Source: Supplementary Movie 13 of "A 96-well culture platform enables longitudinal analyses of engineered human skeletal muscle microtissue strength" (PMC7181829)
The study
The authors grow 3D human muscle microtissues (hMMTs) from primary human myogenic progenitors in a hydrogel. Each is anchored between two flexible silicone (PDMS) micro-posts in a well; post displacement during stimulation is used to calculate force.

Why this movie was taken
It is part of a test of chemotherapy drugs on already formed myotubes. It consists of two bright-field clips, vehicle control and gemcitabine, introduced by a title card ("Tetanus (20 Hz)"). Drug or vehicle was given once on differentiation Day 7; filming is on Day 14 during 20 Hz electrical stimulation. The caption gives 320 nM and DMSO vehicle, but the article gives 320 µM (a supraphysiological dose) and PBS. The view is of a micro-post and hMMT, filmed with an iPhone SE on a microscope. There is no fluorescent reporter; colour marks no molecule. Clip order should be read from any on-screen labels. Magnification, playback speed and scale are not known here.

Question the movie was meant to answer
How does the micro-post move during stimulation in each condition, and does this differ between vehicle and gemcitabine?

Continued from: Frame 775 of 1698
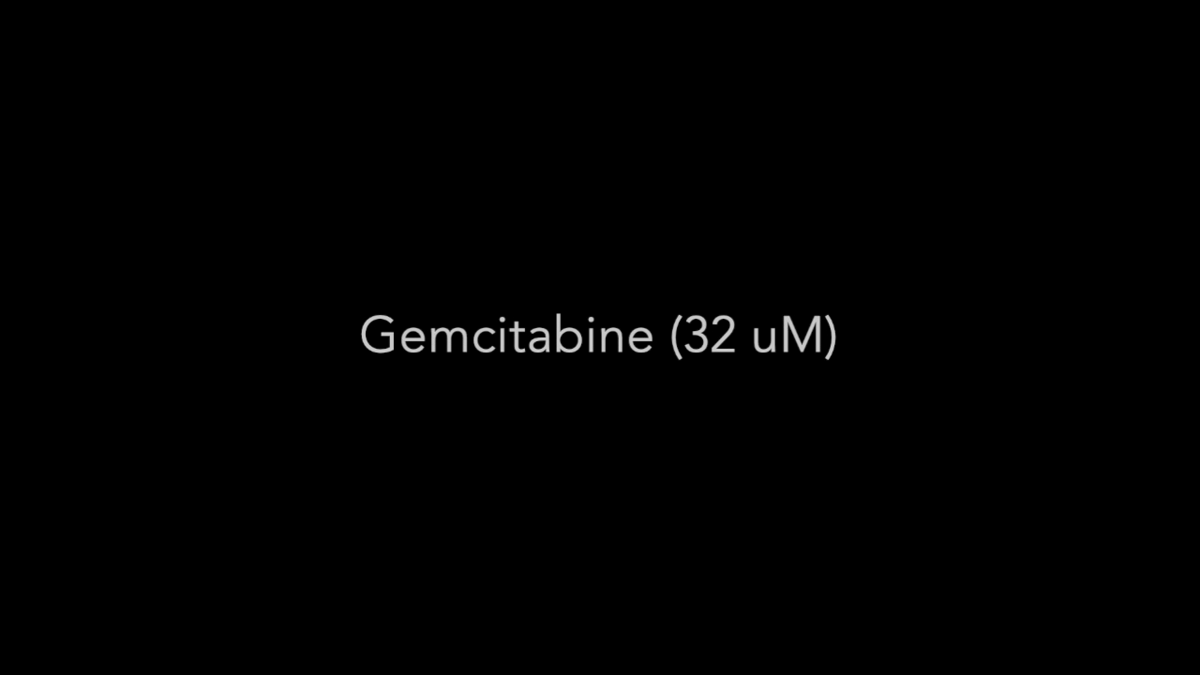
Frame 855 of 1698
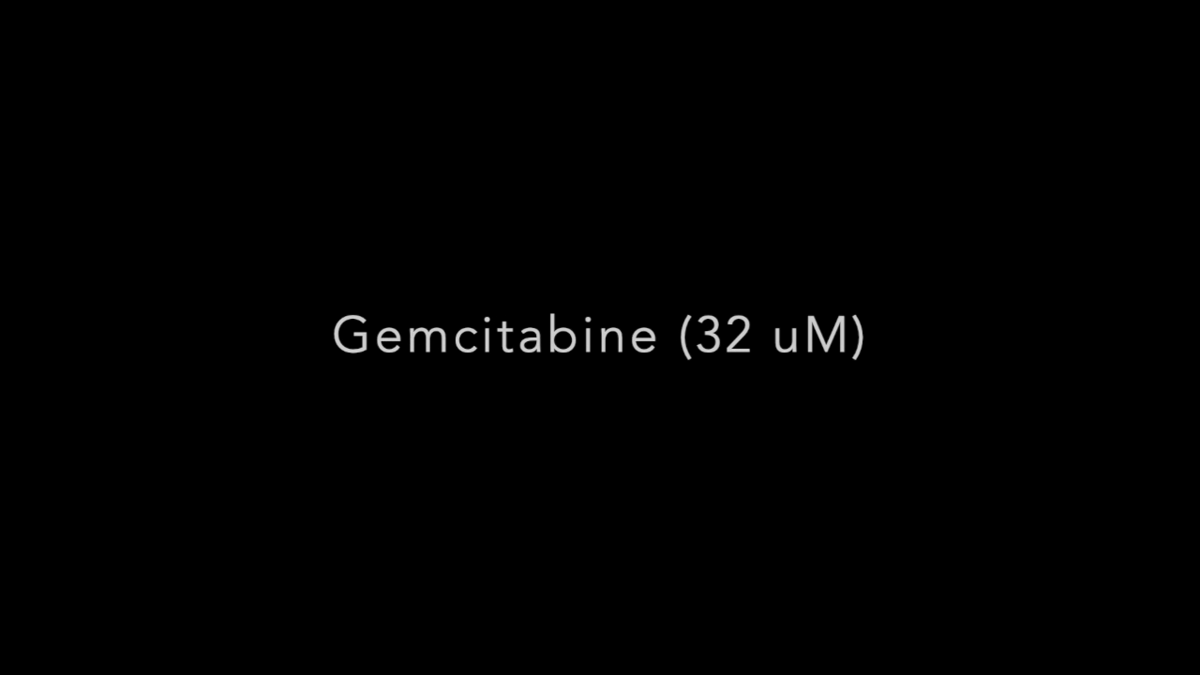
The gemcitabine-treated myotubes remain out of view: only their label is shown, now dimming, so their resting tension and response to 20 Hz stimulation are still unknown.

When they appear, the width of the muscle band will be worth reading alongside the post's movement. A muscle's total force depends on how much contractile material it has in cross-section and how hard that material pulls. If the drug killed myotubes or caused atrophy over the week, the band would probably be thinner or broken and the post would bend less. A band of normal width with little bending would point instead to myotubes that survive but excite, release calcium or form crossbridges poorly, although matrix could preserve width after myotubes are lost. Comparing widths also requires the same magnification and focal height as in the control clip.

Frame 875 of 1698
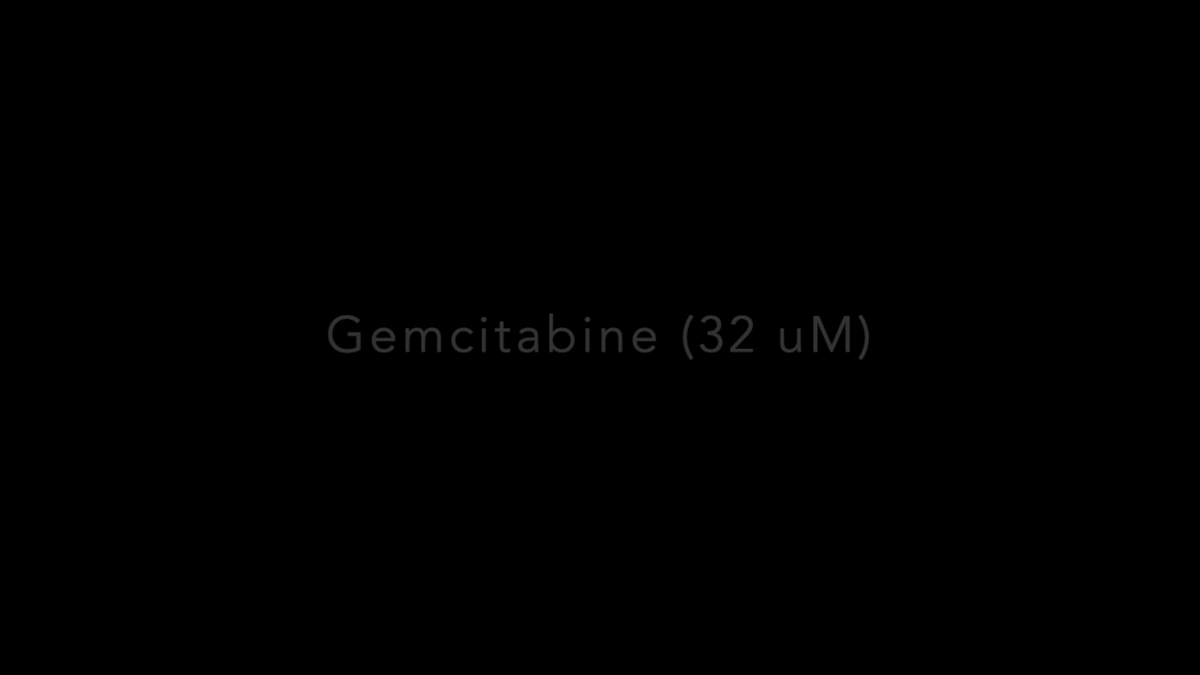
The gemcitabine-treated myotubes have still not appeared: their label has almost faded out, so this interval gives no evidence about whether the drug changed their resting tension or contraction.

The control clip does give two things to compare. One is rhythm: if the treated muscle pulls its post at a similar interval, a shared stimulus protocol becomes the likelier cause in both clips, because two independent tissues would be less likely to match spontaneously. The other is how the movement ends. The control returned fully to its resting position after each pull. If the treated tissue pulls but recoils slowly or incompletely, that would suggest poor calcium reuptake or crossbridges slow to detach, both of which need ATP. Smaller pulls with a clean return would fit fewer or weaker force-producing myotubes, or reduced calcium release, better than impaired relaxation.

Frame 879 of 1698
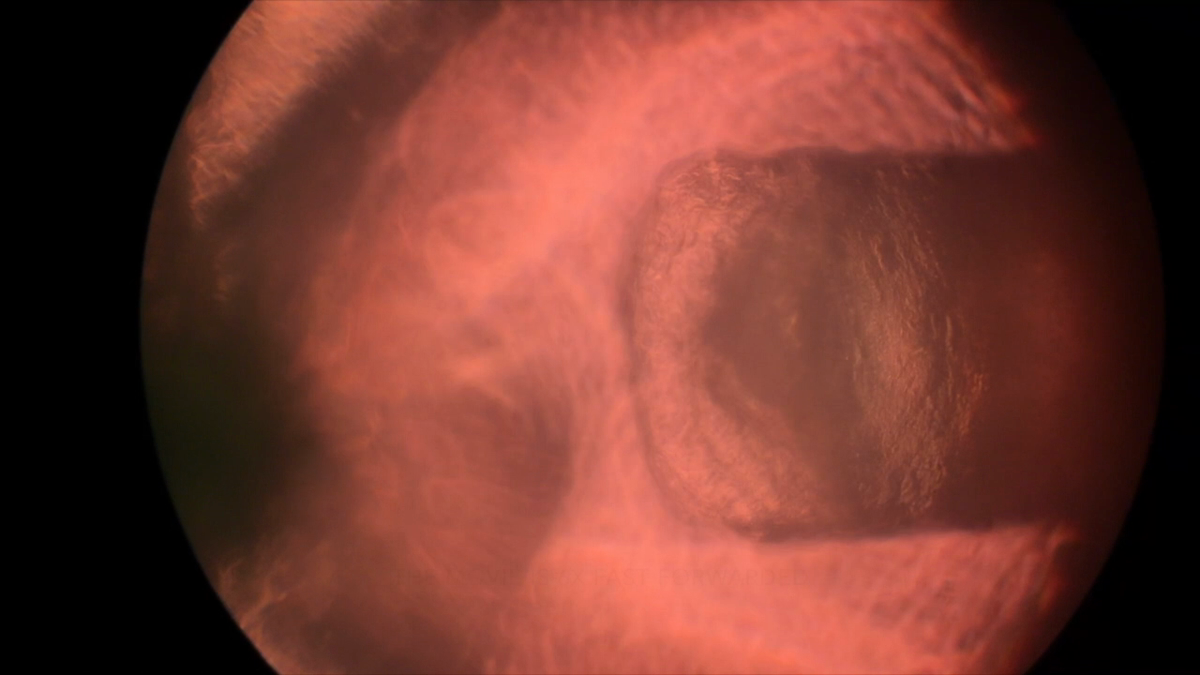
The gemcitabine-treated microtissue is now in view and looks quiet: over the first few tissue frames, neither its rounded outer edge nor the strands crossing the anchor shift measurably. As with the control, this gives only a provisional starting position, because a held contraction could look equally still and no stimulus marker is visible.

A week after the drug, the tissue still appears anchored. The darker band, probably muscle, leaves the post about as wide as the anchor itself, with continuous side margins and no obvious break. That argues against gross detachment or collapse, as expected if many non-dividing myotubes survived. It does not show that they can contract, since matrix alone could preserve this outline, and bright field cannot reveal sarcomere loss or mild atrophy here.

The 6× label seen in the control clip is not visible here, so matching playback should not yet be assumed when contraction rhythms are compared.

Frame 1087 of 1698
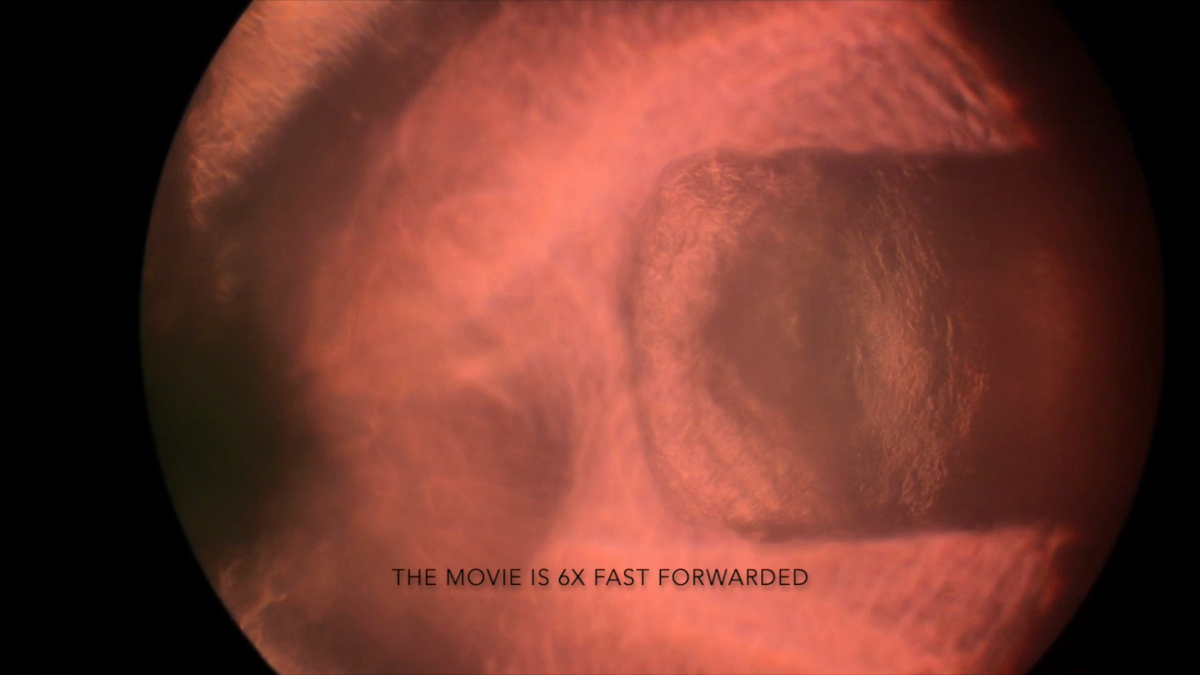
The gemcitabine-treated myotubes still contract and relax a week after exposure, but bend their post less than the control did. After lying still for about 40 frames, the tissue pulls three times: the anchor is drawn toward the muscle band, held while the displacement creeps up, released, and is now close to rest again, while the well stays still. The pulls reach about a twenty-eighth to a thirtieth of the anchor's length, roughly seven-tenths of the control's early pulls in proportion.

The time course is the control's in miniature: a fast rise, a climb of about 25 frames without sagging, and half relaxation in about 12 frames or less from the peak. Excitation, calcium release and crossbridges therefore work together as a fused tetanus, and calcium reuptake still works. A deficit would fit fewer myotubes, fewer sarcomeres or less calcium release better than failed relaxation, but a stiffer post, a different attachment height or ordinary variation between tissues could also reduce bending.

The 6× label has now appeared, so the clips share a stated playback speed. The bouts last about as long as the control's and come at nearly as short an interval, which fits the same kind of external stimulus train.

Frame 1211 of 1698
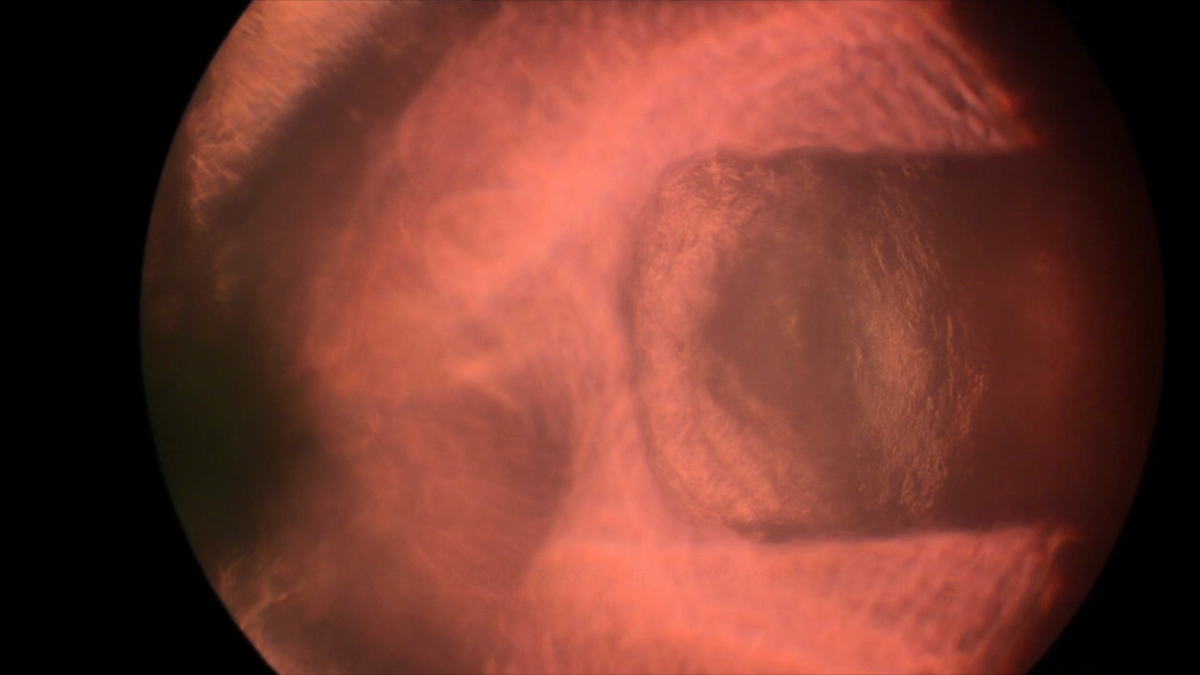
The myotubes given 32 µM gemcitabine complete two more contraction and relaxation cycles, each weaker than the one before, and the muscle is again near rest. The anchor is drawn toward the muscle band by about a thirty-third and then a thirty-fifth of its length while the well stays put. With five pulls seen, the smaller bending in this tissue is not a missed peak: it stays at about seven-tenths to three-quarters of the control's, pull for pull.

From the first bout to the fifth, the pull falls by about a fifth, much like the control's fall of nearly a quarter. The treated muscle therefore starts weaker but loses force at a similar rate, which argues against a special loss of endurance such as a failing ATP supply. It fits a lower capacity from the outset, from fewer contractile myotubes, fewer sarcomeres or less calcium released per train, or simply a different tissue and post.

Relaxation is again prompt, but ends with a slow tail that leaves the anchor about 6% of the last pull short of its first outline. Part of that is a slight shift of the view, so it is weak evidence for residual tension, and there is no contracture.

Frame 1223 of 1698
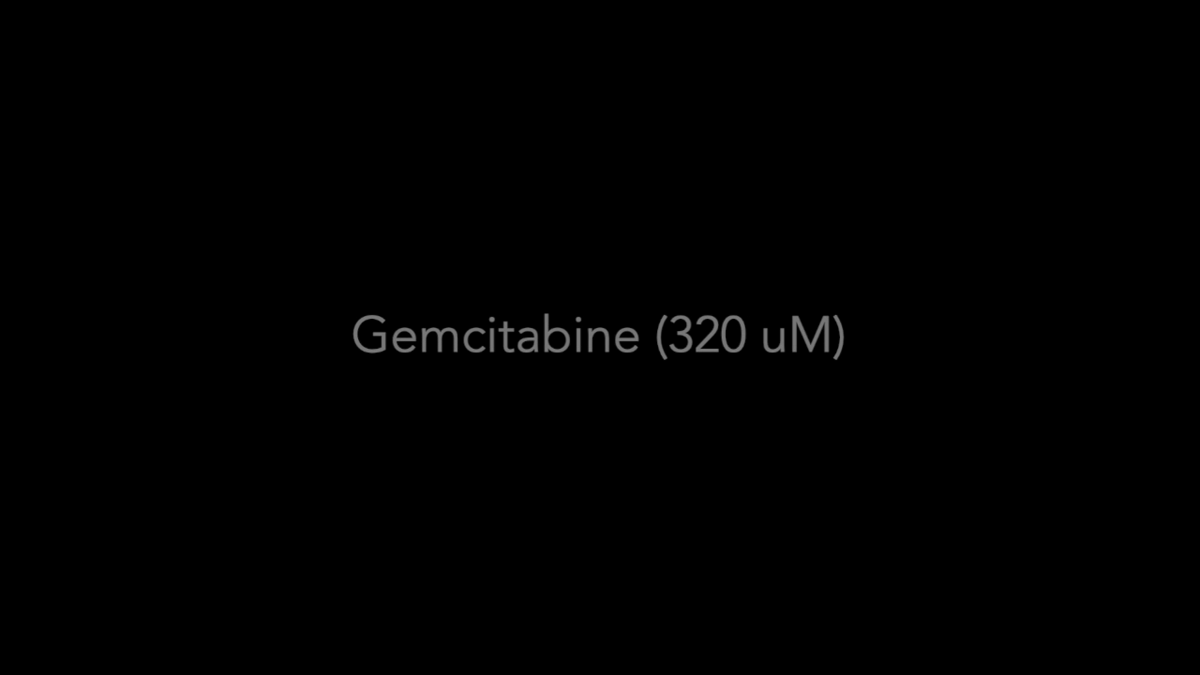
The muscle exposed to 32 µM gemcitabine stays near rest until its clip ends, and a new label, "Gemcitabine (320 uM)", introduces a third tissue that is not yet in view. This resolves the doubt about dose: 32 µM was probably a deliberate lower dose, and the label now coming matches the article's 320 µM.

The comparison therefore becomes a small dose series. If the pull at 32 µM, about seven-tenths of the control's, was reduced by the drug, a tenfold higher dose should weaken the myotubes further, unless their uptake or the kinases that activate gemcitabine were already saturated. A pull as large as the control's would instead suggest that the weakness at 32 µM reflected tissue variation or post mechanics. Almost no pull would fit more extensive myotube damage, and a thinned or broken muscle band would point to loss of the cells themselves.

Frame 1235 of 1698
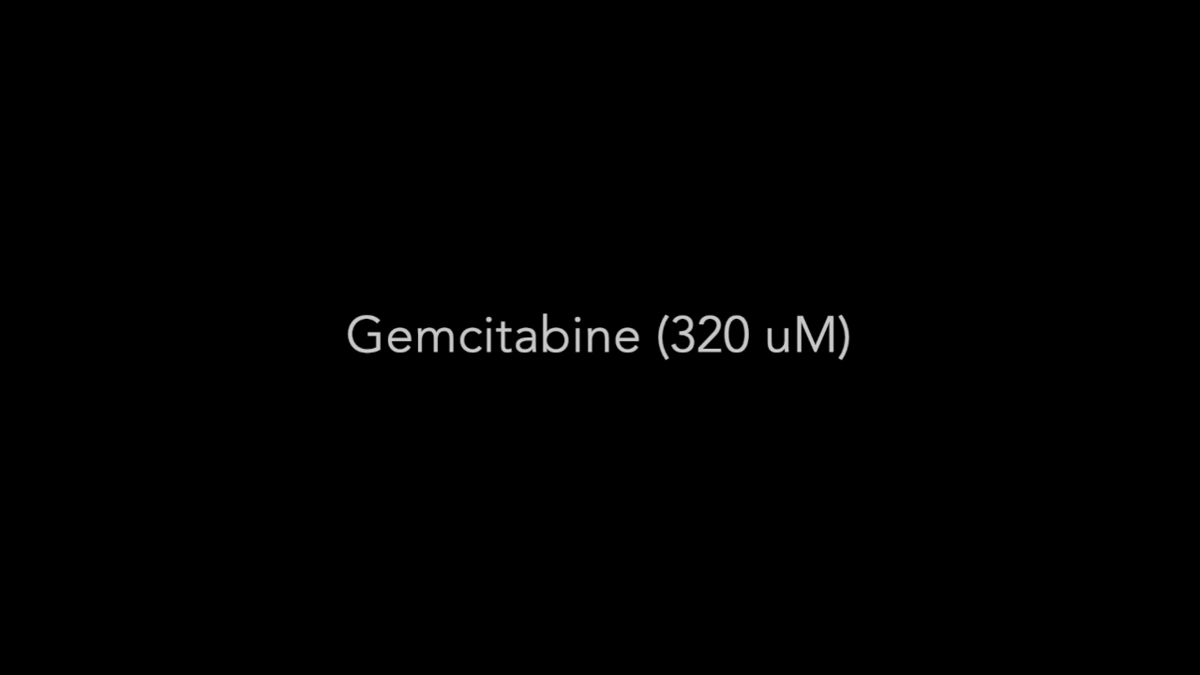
The myotubes given 320 µM gemcitabine have not yet appeared: their label has only grown brighter, so this interval says nothing about their resting tension or their response to 20 Hz stimulation.

One further point bears on the dose comparison. In other cells, cytidine deaminase converts much of the gemcitabine to a far less active product, while the phosphorylated drug stays trapped inside. A single Day 7 dose may therefore have been a limited pulse of exposure, and the Day 14 muscle would show the damage that remained after any repair. If the 320 µM tissue still pulls in clean bouts but less than at 32 µM, that would fit a graded, lasting loss of contractile capacity. With one tissue per dose, though, even an ordered decline could be chance variation between microtissues.

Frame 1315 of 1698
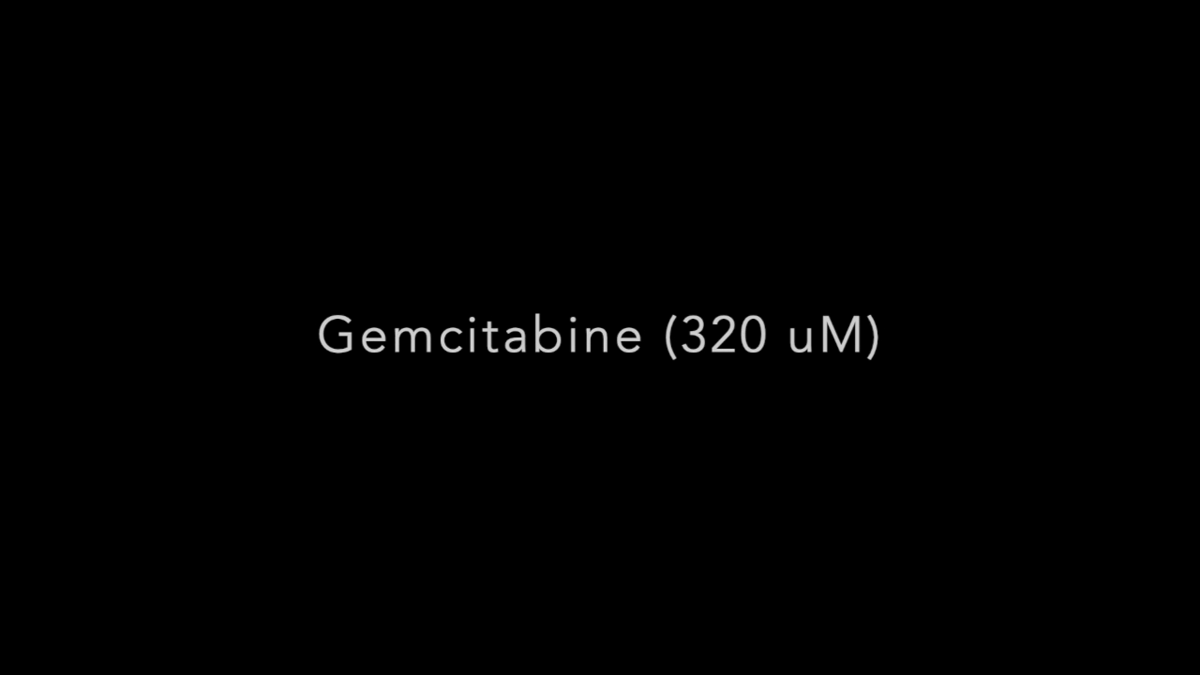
The myotubes given 320 µM gemcitabine are still out of view: only their label is shown, now beginning to dim, so their resting tension and tetanic pull remain unknown.

One limit should be set before they appear. For small deflections, an elastic post bends roughly in proportion to force, and the 32 µM tissue's pulls, about a twenty-eighth to a thirty-fifth of the anchor's length, are small but clear. If the higher dose weakened the myotubes severalfold further, the post might look still by eye even though some crossbridges were cycling. A motionless post would therefore mean force below detection, not necessarily dead muscle. It could reflect myotube loss, but also surviving myotubes that fail to excite or release calcium. Slight movement repeated along the muscle axis, with the well edge still, would instead show that at least some myotubes remain contractile.

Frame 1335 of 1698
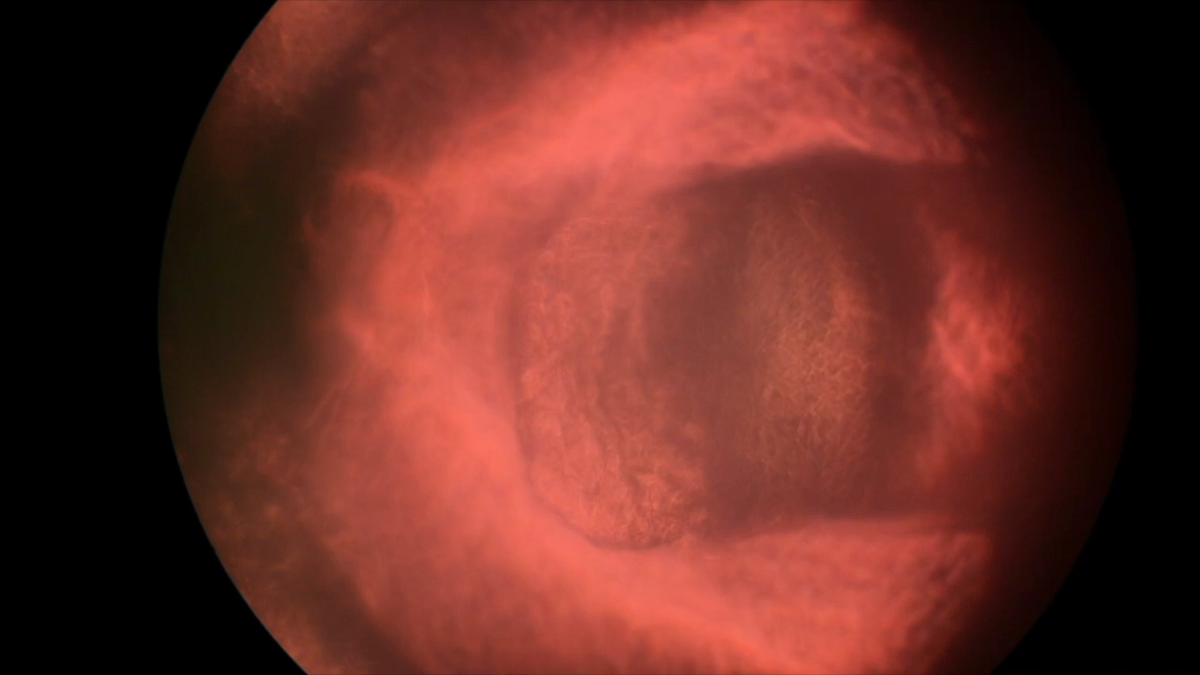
The microtissue given 320 µM gemcitabine is now in view and still anchored a week after the dose, but a single view of it cannot show whether its myotubes are resting or pulling. The darker band, probably muscle, leaves the post about as wide as the anchor, with side margins that are continuous where they can be seen. Even the highest dose has therefore not visibly detached or severed the tissue here, which weakens the earlier prediction of a thinned or broken band.

That fits survival of many post-mitotic myotubes, but remodelled matrix could hold the same outline after contractile cells were lost. The face of the anchor away from the muscle looks coarse and crumpled, with fine strands nearer the band. A control tissue in the same study's irinotecan movie has a similarly coarse face, so this is probably ordinary variation in how cells and matrix wrap the post rather than a mark of the drug.

Intact shape with little post bending would place the deficit within the muscle, in its sarcomeres, calcium release or myotube number, rather than in lost attachment.

